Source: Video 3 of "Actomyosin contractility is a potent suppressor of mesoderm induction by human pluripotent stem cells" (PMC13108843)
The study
The authors raise or lower actomyosin contractility in human pluripotent stem cells, with drugs or genetic tools, and test what this does when the cells are driven towards mesoderm by CHIR, a GSK3β inhibitor that activates the WNT pathway by protecting β-catenin from degradation.

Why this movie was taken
To follow endogenous β-catenin in living cells during CHIR treatment. The cells are human induced pluripotent stem cells with mEGFP knocked in at the β-catenin gene; the grey signal is mEGFP-β-catenin, the only marker shown. Left panel: CHIR plus vehicle (water). Right panel: CHIR plus 10 μM Y-27632, a ROCK inhibitor that lowers contractility. The general protocol adds the drug before CHIR, but the caption does not give the pretreatment for this movie. Confocal imaging, denoised; printed clock in hh:mm, from 00:00 to 22:00, 45 frames (about 30 min apart if evenly spaced). Scale bar 10 μm.

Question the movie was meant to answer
Where is β-catenin in the cells over time under CHIR, and does this differ between vehicle and ROCK inhibitor?

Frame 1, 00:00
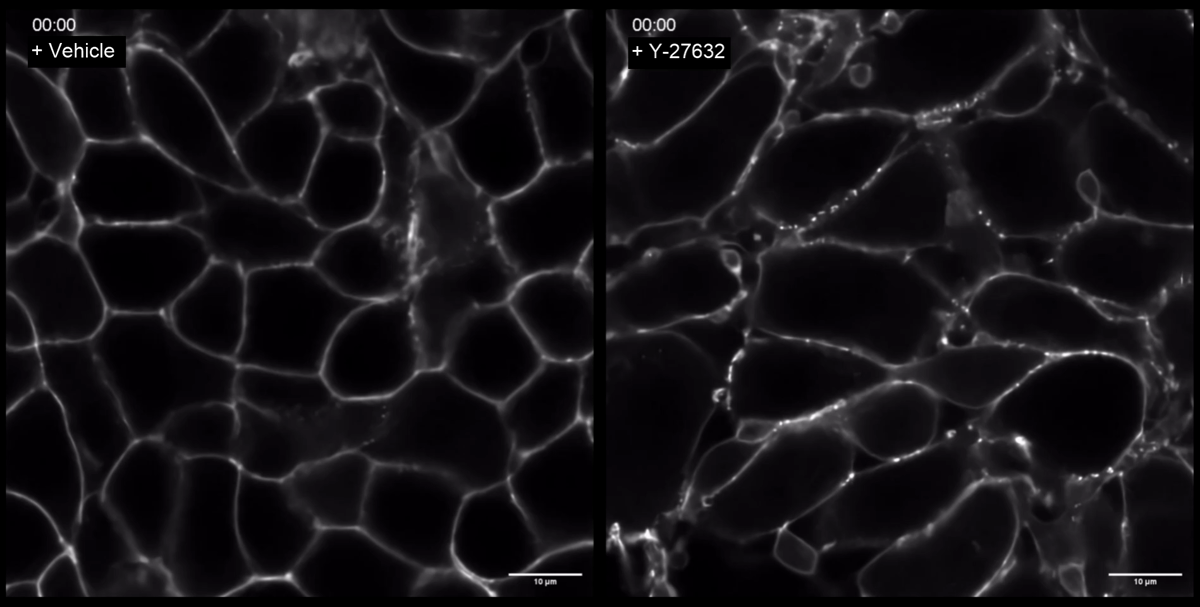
These human pluripotent stem cells form an epithelial sheet in which β-catenin does two jobs. Bound to cadherin tails, it links adherens junctions through α-catenin to actomyosin. The free pool is normally phosphorylated by GSK3β in the destruction complex and degraded. CHIR blocks that step, so free β-catenin should build up, enter nuclei and, with TCF/LEF, switch on mesoderm genes. ROCK keeps myosin II active, and Y-27632 removes much of that pull, so the experiment asks whether contractility alters how β-catenin is shared between junctions, cytoplasm and nucleus.

At 00:00 nearly all visible mEGFP-β-catenin is junctional in both conditions. Cytoplasm and nuclei are almost equally dark, as expected if the free pool is still being cleared. Vehicle cells are compact and polygonal, joined by mostly smooth, continuous junctions. The Y-27632 cells already look different: they have broader, more elongated profiles, some contacts broken into bright puncta, and small membrane loops and apparent gaps where cells meet. This fits relaxed cells spreading, with cadherin–catenin complexes clustered along slack or remodelling contacts. A difference this early suggests the inhibitor was acting before the clock started, although local density or the height of the optical section could contribute.

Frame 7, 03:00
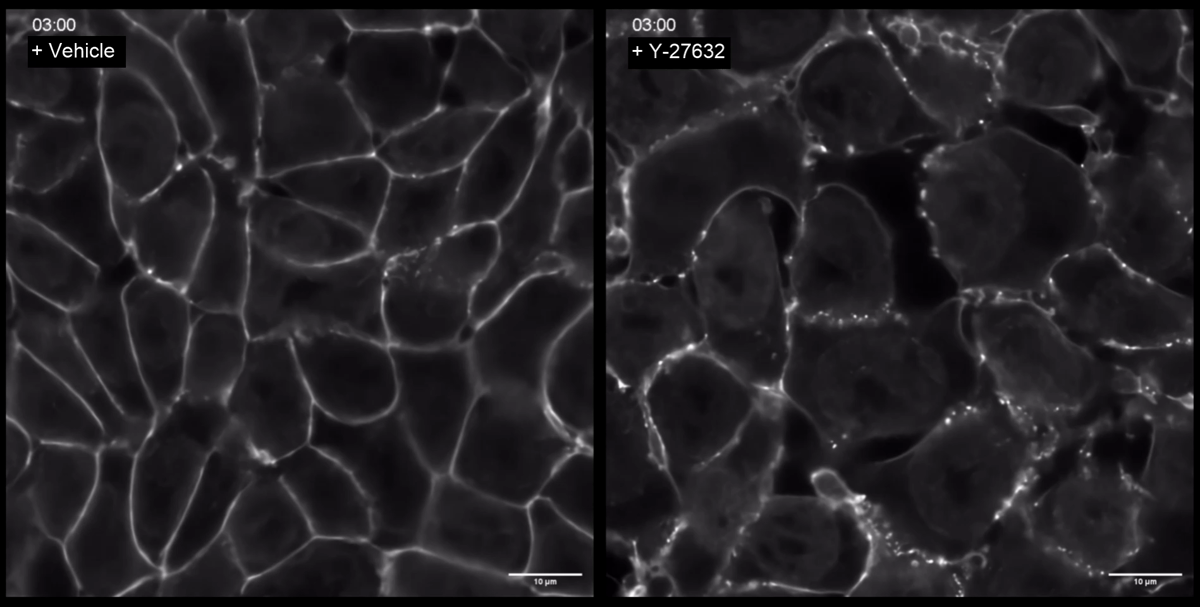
Both sheets are building up free β-catenin at nearly the same pace, as expected once CHIR blocks GSK3β and newly made protein escapes degradation. The diffuse signal climbs from the first half hour in both, with no clear lag: Y-27632 cells start slightly higher, vehicle cells catch up, and the two are almost level by 03:00. What differs is where the protein goes. From about 02:00–02:30 several Y-27632 nuclei stand out, with dark patches that are probably nucleoli, and by 03:00 the clearest are one and a half to two times as bright as nearby cytoplasm. Only a few vehicle nuclei show, more faintly. So low contractility seems to change how β-catenin is shared out more than how fast it is stabilised, although flat cells may simply expose their nuclei better.

Junctions keep strong signal, so new protein is the simplest source, though release from junctions could contribute under Y-27632. Vehicle contacts stay mostly continuous, with a few small gaps; large, round, evenly hazy vehicle cells at 01:30 and 02:00 may be in mitosis. Y-27632 contacts stay about as punctate as at the start, but wider spaces open between cells from about 02:30, probably because low tension leaves cadherin–catenin clusters poorly consolidated.

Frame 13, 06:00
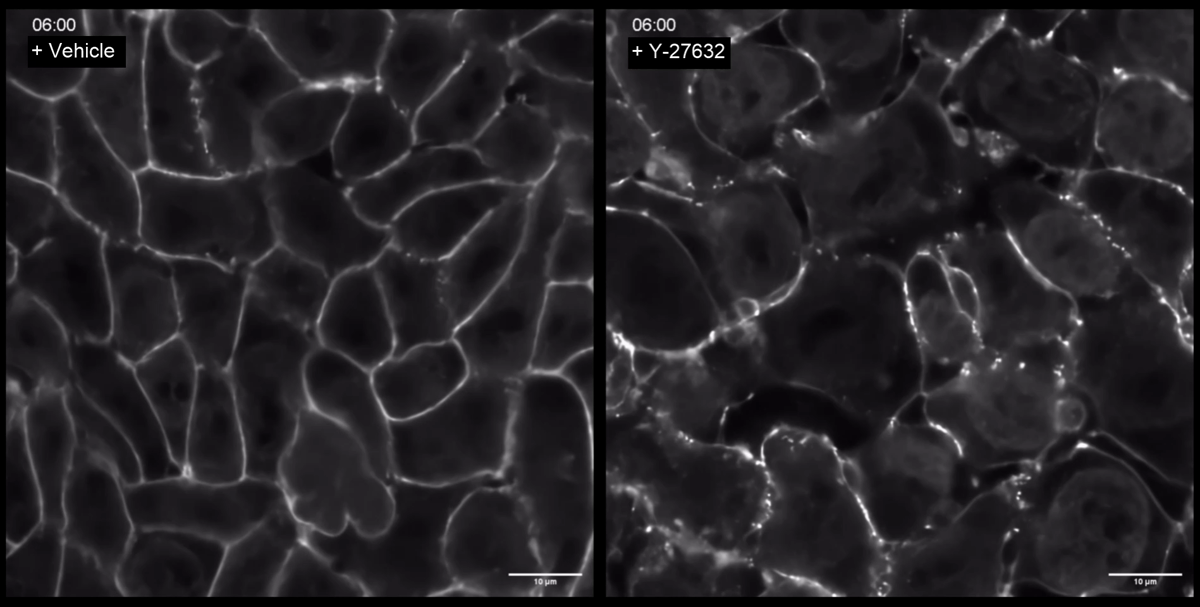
Free β-catenin stops rising in this interval. The haze peaks at about 04:00 in vehicle and 04:30 under Y-27632, then eases slightly, so loss now probably balances protected synthesis. The conditions differ mainly in distribution. Under Y-27632 many nuclei stand out from 04:30, the clearest about two and a half times as bright as the dark cytoplasm beside them, though some cells show no excess. Most vehicle nuclei are no brighter than their cytoplasm. Thin cytoplasm in broad cells could exaggerate this contrast.

A large Y-27632 cell with a visible nucleus at 03:00 becomes evenly filled with β-catenin at 03:30–04:00. By 04:30 two nucleated cells occupy its site along a straight, β-catenin-lined contact, so it probably divided, and both nuclei already hold β-catenin. An oval, evenly filled cell at 05:00–05:30 may do the same: two small cells with bright nuclei flank its site at 06:00. No furrow was caught.

Low-ROCK gaps reshape beside both punctate and continuous contacts, so cells probably keep remaking loosely anchored junctions. Vehicle junctions remain mainly continuous. Diffusely bright vehicle cells at 04:00–04:30 and a lobed one at 06:00 may be dying, and I would not count them as WNT responses.

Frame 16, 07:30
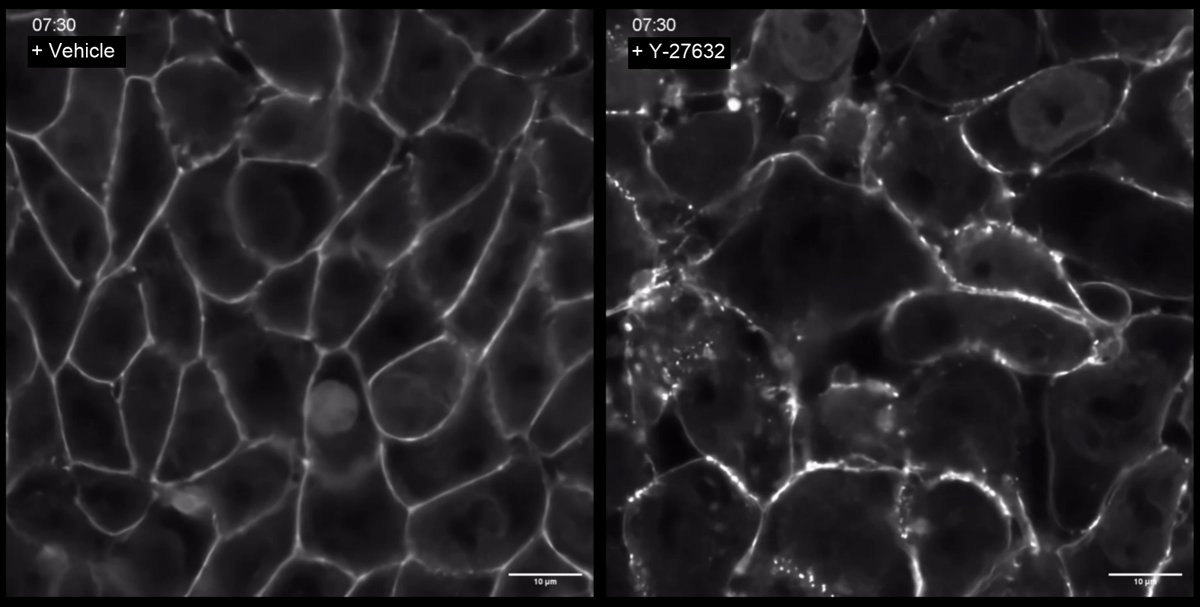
Under Y-27632 the diffuse β-catenin pool dips, and fewer nuclei stand out than at 06:00. The upper right cell still has a nucleus about twice as bright as its cytoplasm, with a probable dark nucleolus, but the large central cell and most of its neighbours are now dim. Vehicle haze does not dip, so this is local to the low-ROCK field. A change in section height could contribute, because junctions brighten as interiors dim. Vehicle nuclei show little or no excess, so the difference between conditions persists in fewer cells.

Low-ROCK cells also keep rebuilding contacts. The gap below the large central cell at 06:00 narrows by 06:30 as neighbouring edges meet in a more continuous junction, yet spaces remain or open elsewhere by 07:30. Cadherin–catenin complexes can evidently still assemble, but probably anchor less stably. Scattered puncta over the left-hand cell could be a tilted contact seen face-on or internalised complexes.

In vehicle, the lobed cell seems to condense by 06:30, very bright rounded fragments lie near its site at 07:00, and by 07:30 a smooth bright body sits inside an intact cell outline. This favours apoptosis with extrusion or engulfment by a neighbour, though 30-minute sampling makes its identity uncertain.

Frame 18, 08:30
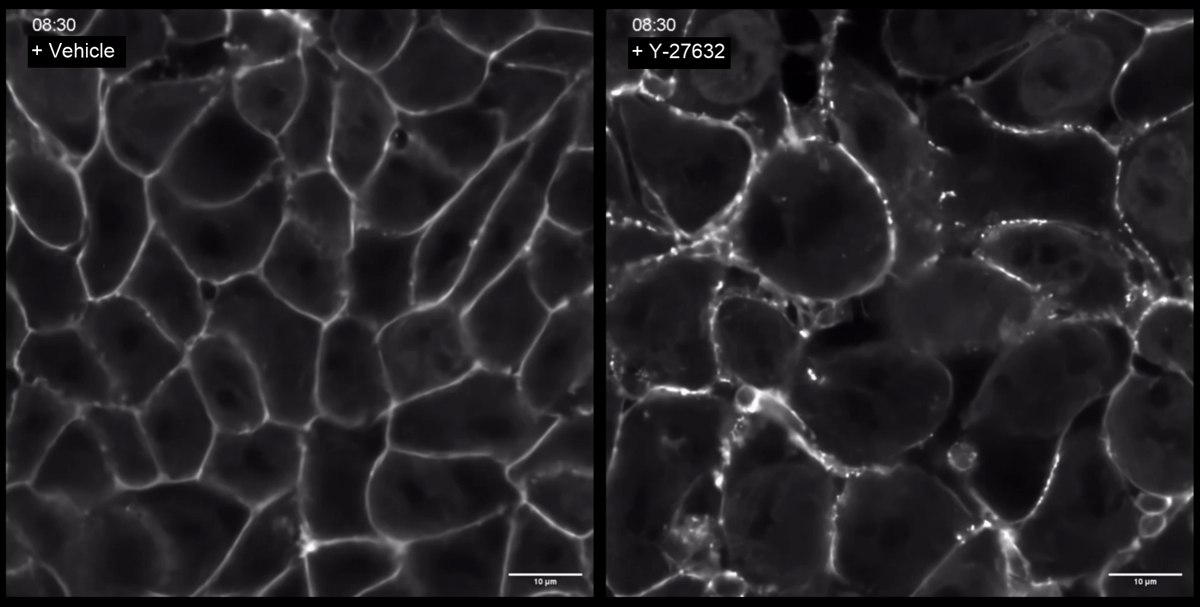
Low-ROCK cells are still reshaping and remaking contacts faster than they gain nuclear β-catenin. The large central Y-27632 cell goes from angular to oval to nearly round within an hour, keeping a β-catenin-rich edge. Its dim interior keeps dark patches that could be nucleoli, unlike the evenly filled cells that looked mitotic between 03:30 and 05:30, so this may be a shape change of an interphase cell rather than rounding for division. No chromosomes are labelled, and neighbours shifting or a change in section height could give the same outline.

Below it, a small cell becomes enclosed by punctate junctions while a gap persists beside it, crossed by thin membrane threads and loops. These are probably tethers left where cadherin–catenin clusters hold as edges part. Nuclear excess remains confined to a few Y-27632 cells, and the upper-right nucleus remains among the clearest.

Vehicle junctions stay continuous and nuclei show little excess. The bright body inside the vehicle cell is gone by 08:00, leaving no lasting gap, which fits clearance, though it may have left the focal plane. Two smaller bright bodies at lower contacts are still present at 08:00 and gone by 08:30.

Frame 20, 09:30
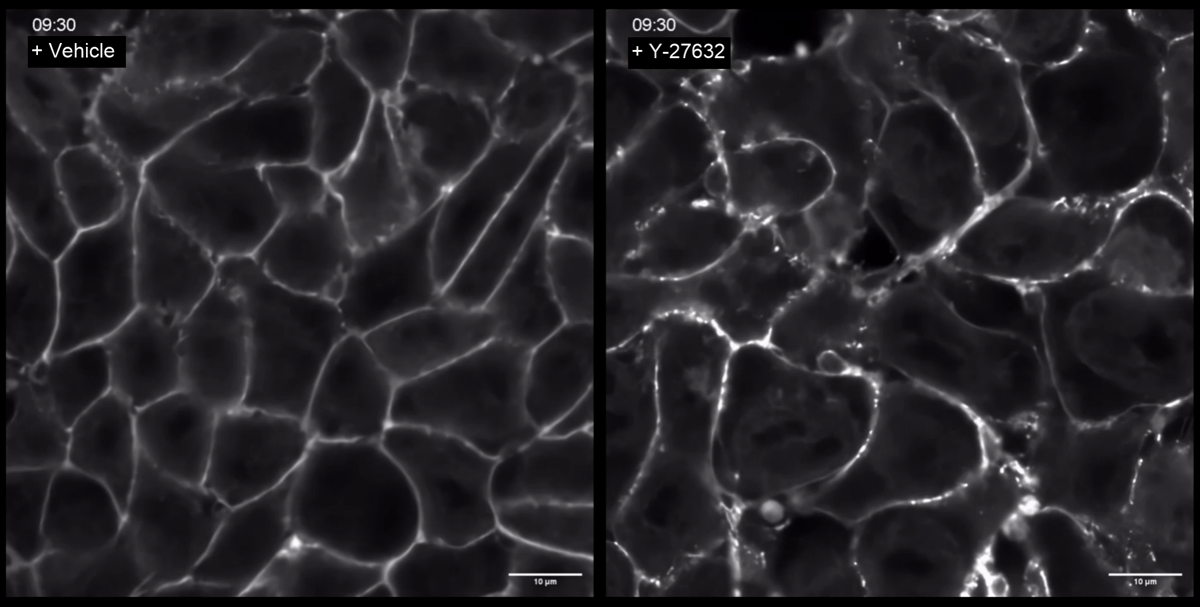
Low-ROCK cells keep exchanging neighbours quickly enough that the large rounded cell can no longer be matched. By 09:00 two smaller rounded cells, each edged with β-catenin, flank its former site across a dark gap with puncta, and by 09:30 they differ in shape. They could be daughters, but no furrow was caught, each already has a nucleus-like interior, and the cell between 08:00 and 08:30 never became evenly filled as the likely dividing cells did earlier. Separation or replacement by neighbours is as good an explanation.

The gap below the rounded cell fills by 09:00, while another is open beside the two cells by 09:30. Small, evenly bright bodies at lower contacts could be blebs or dying-cell fragments.

In vehicle, a rectangular lower cell becomes large, round and much dimmer than its neighbours by 09:30 while keeping smooth junctions. Mitotic-looking cells elsewhere in this sheet were evenly hazy rather than dim, so swelling or a different section through the cell fits at least as well as mitosis. A few vehicle contacts are now beaded, but most remain continuous. Nuclear β-catenin has not clearly risen: a few Y-27632 nuclei show excess, vehicle nuclei little.

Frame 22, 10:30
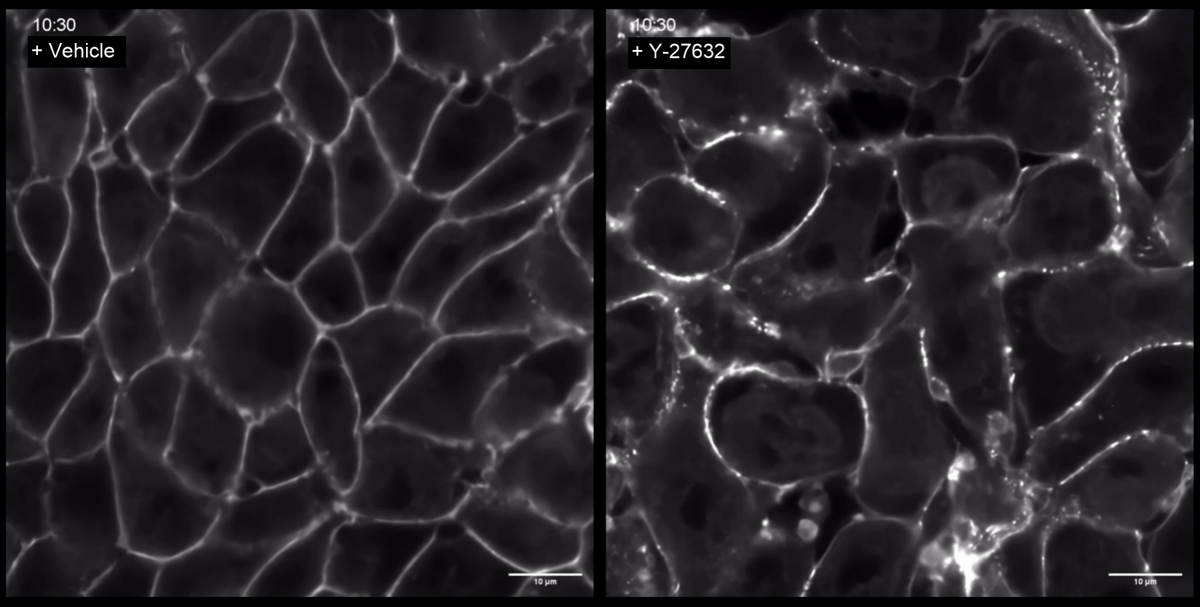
Low-ROCK cells keep changing shape and partners within half an hour, which fits weak cortical tension and loosely anchored contacts. By 10:00 two neighbours of the large lower cell are nearly round, and by 10:30 the same sites hold elongated cells, one column-like. Such fast swings make rounding alone weak evidence for mitosis. The upper gap widens at 10:00, then shrinks to a slit as edges meet, while another space opens above. Junctional β-catenin stays punctate but forms continuous stretches around the large cell.

Nuclear accumulation remains selective: one upper Y-27632 cell has a clearly brighter nucleus at 10:00 and 10:30, and the large cell's nucleus shows a faint excess around probable nucleoli. Rounded bright bodies collect at lower contacts, probably blebs or dying-cell fragments.

Vehicle junctions remain mostly continuous as neighbours shift, with little nuclear excess. The round lower vehicle cell is still round at 10:00, now less dim and with faint structure that may be a nucleus, and I cannot trace it to daughters at 10:30. Another large round vehicle cell, with a fuzzier, beaded edge, appears higher in the sheet at 10:30.

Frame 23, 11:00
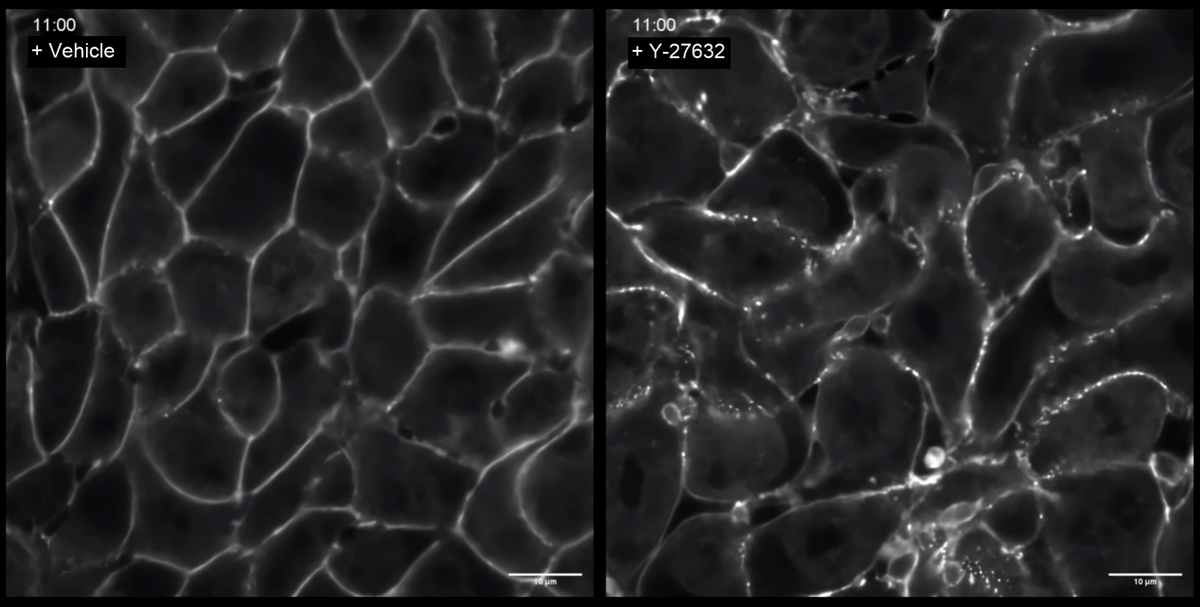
Cells in both sheets changed shape and partners so much this half hour that few can be matched, so I would not credit it all to low contractility, as my earlier notes tended to. A small shift in field or focal height probably adds to real movement.

What persists is junction quality. Vehicle contacts remain mostly smooth lines, though a few small gaps now open at cell corners. Y-27632 contacts remain punctate, with membrane loops where three or more cells meet. The upper low-ROCK gap is now a row of small holes divided by thin threads, which fits edges re-adhering at scattered cadherin–catenin clusters. One bright, compact body sits in a lower gap, probably a bleb or dying-cell fragment.

Nuclear β-catenin has not clearly risen: a few Y-27632 nuclei stand out slightly, while some vehicle cells look diffusely brighter without a nuclear excess. The large round vehicle cell is gone; smaller cells occupy its area, but division was not seen.

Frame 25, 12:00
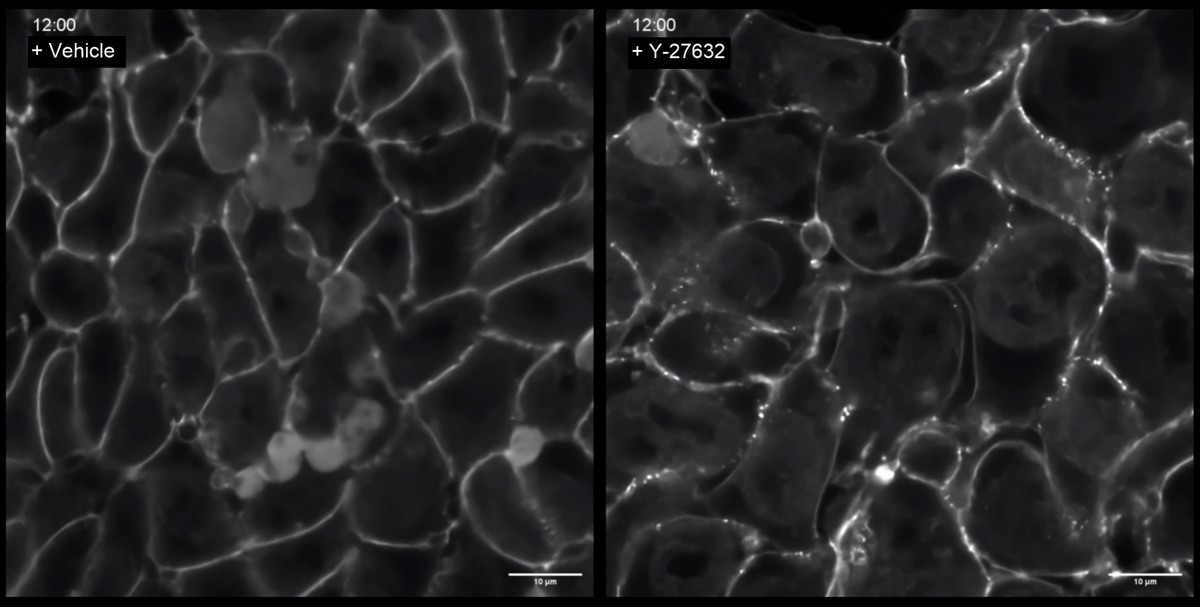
Several vehicle cells now appear to be dying within a sheet that largely keeps its junctions. A lobed cell with bright, even β-catenin signal at 11:30 is replaced by a chain of rounded bodies by 12:00, and a broader cell above seems to condense into one or two bright masses. This favours apoptotic shrinkage and fragmentation, with β-catenin concentrated in a smaller volume, so I would not read the brightness as WNT activation. Neighbouring junctions stay mostly continuous, with some local breaks. In other cells, caspase-activated ROCK1 drives apoptotic blebbing; here Y-27632 also has a bright rounded cell and small bodies, so death is not confined to vehicle.

Nuclear β-catenin is now easier to see in several Y-27632 cells, including a large round nucleus at right-centre with dark probable nucleoli, already visible at 11:30 in a more irregular shape. Vehicle nuclei remain faint. Beside that cell, two β-catenin-lined membranes run parallel, probably facing edges that have separated or a thin intervening process. Section height may contribute to the nuclear gain.

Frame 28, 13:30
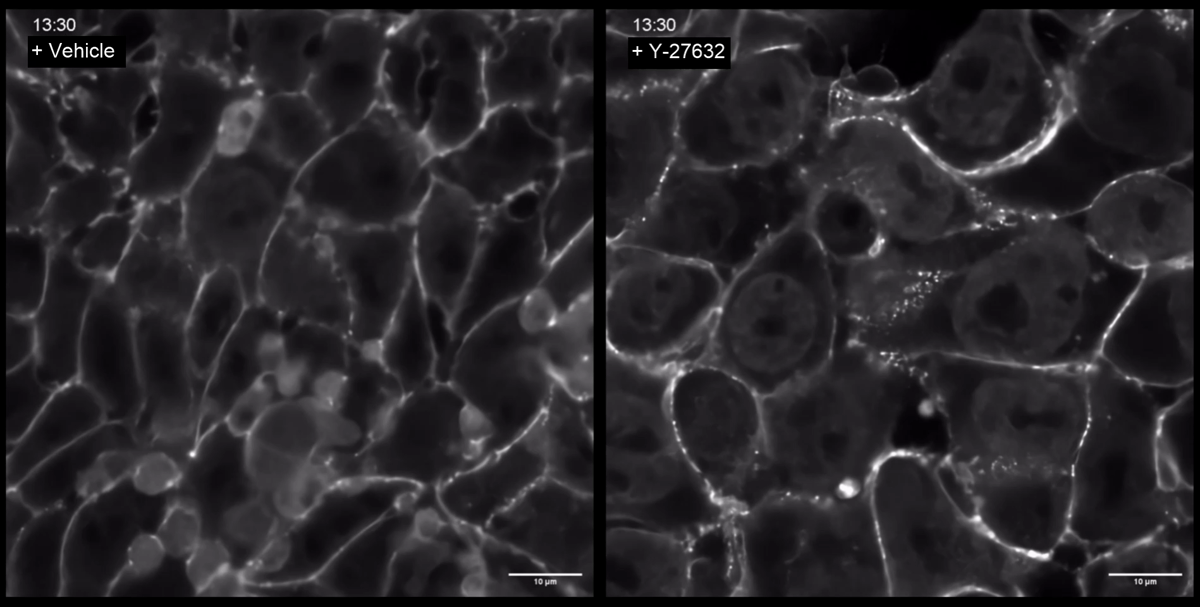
Nuclear β-catenin is again widespread under Y-27632, about as strong as at 06:00 rather than at a new high. By 13:30 many nuclei, including that of a teardrop-shaped central cell, are brighter than their cytoplasm around dark probable nucleoli, the clearest about twofold. The diffuse signal has also recovered from its low at 08:00 to roughly its early peak. The large right-centre nucleus stays visible across the interval, so section height alone is unlikely to explain it; import, nuclear retention or both are probably sustained. A few vehicle nuclei show faintly, but most remain dark.

Low-ROCK cells still bind one another unevenly: the cell-free space already present along the upper edge at 12:00 persists, beside a thick, multistranded contact. Broad fields of β-catenin puncta probably mark tilted or overlapping contacts seen face-on, so some of what I called broken junctions may be geometry.

In vehicle, the chain of dying-cell bodies is largely gone by 12:30, beneath continuous junctions, which fits clearance or extrusion. New bright bodies then accumulate, mainly low in the sheet, and by 13:30 they cover far more area than in any earlier frame, so death is probably accelerating. By 13:30 several vehicle contacts look thinner or beaded with small gaps, though focus may contribute.

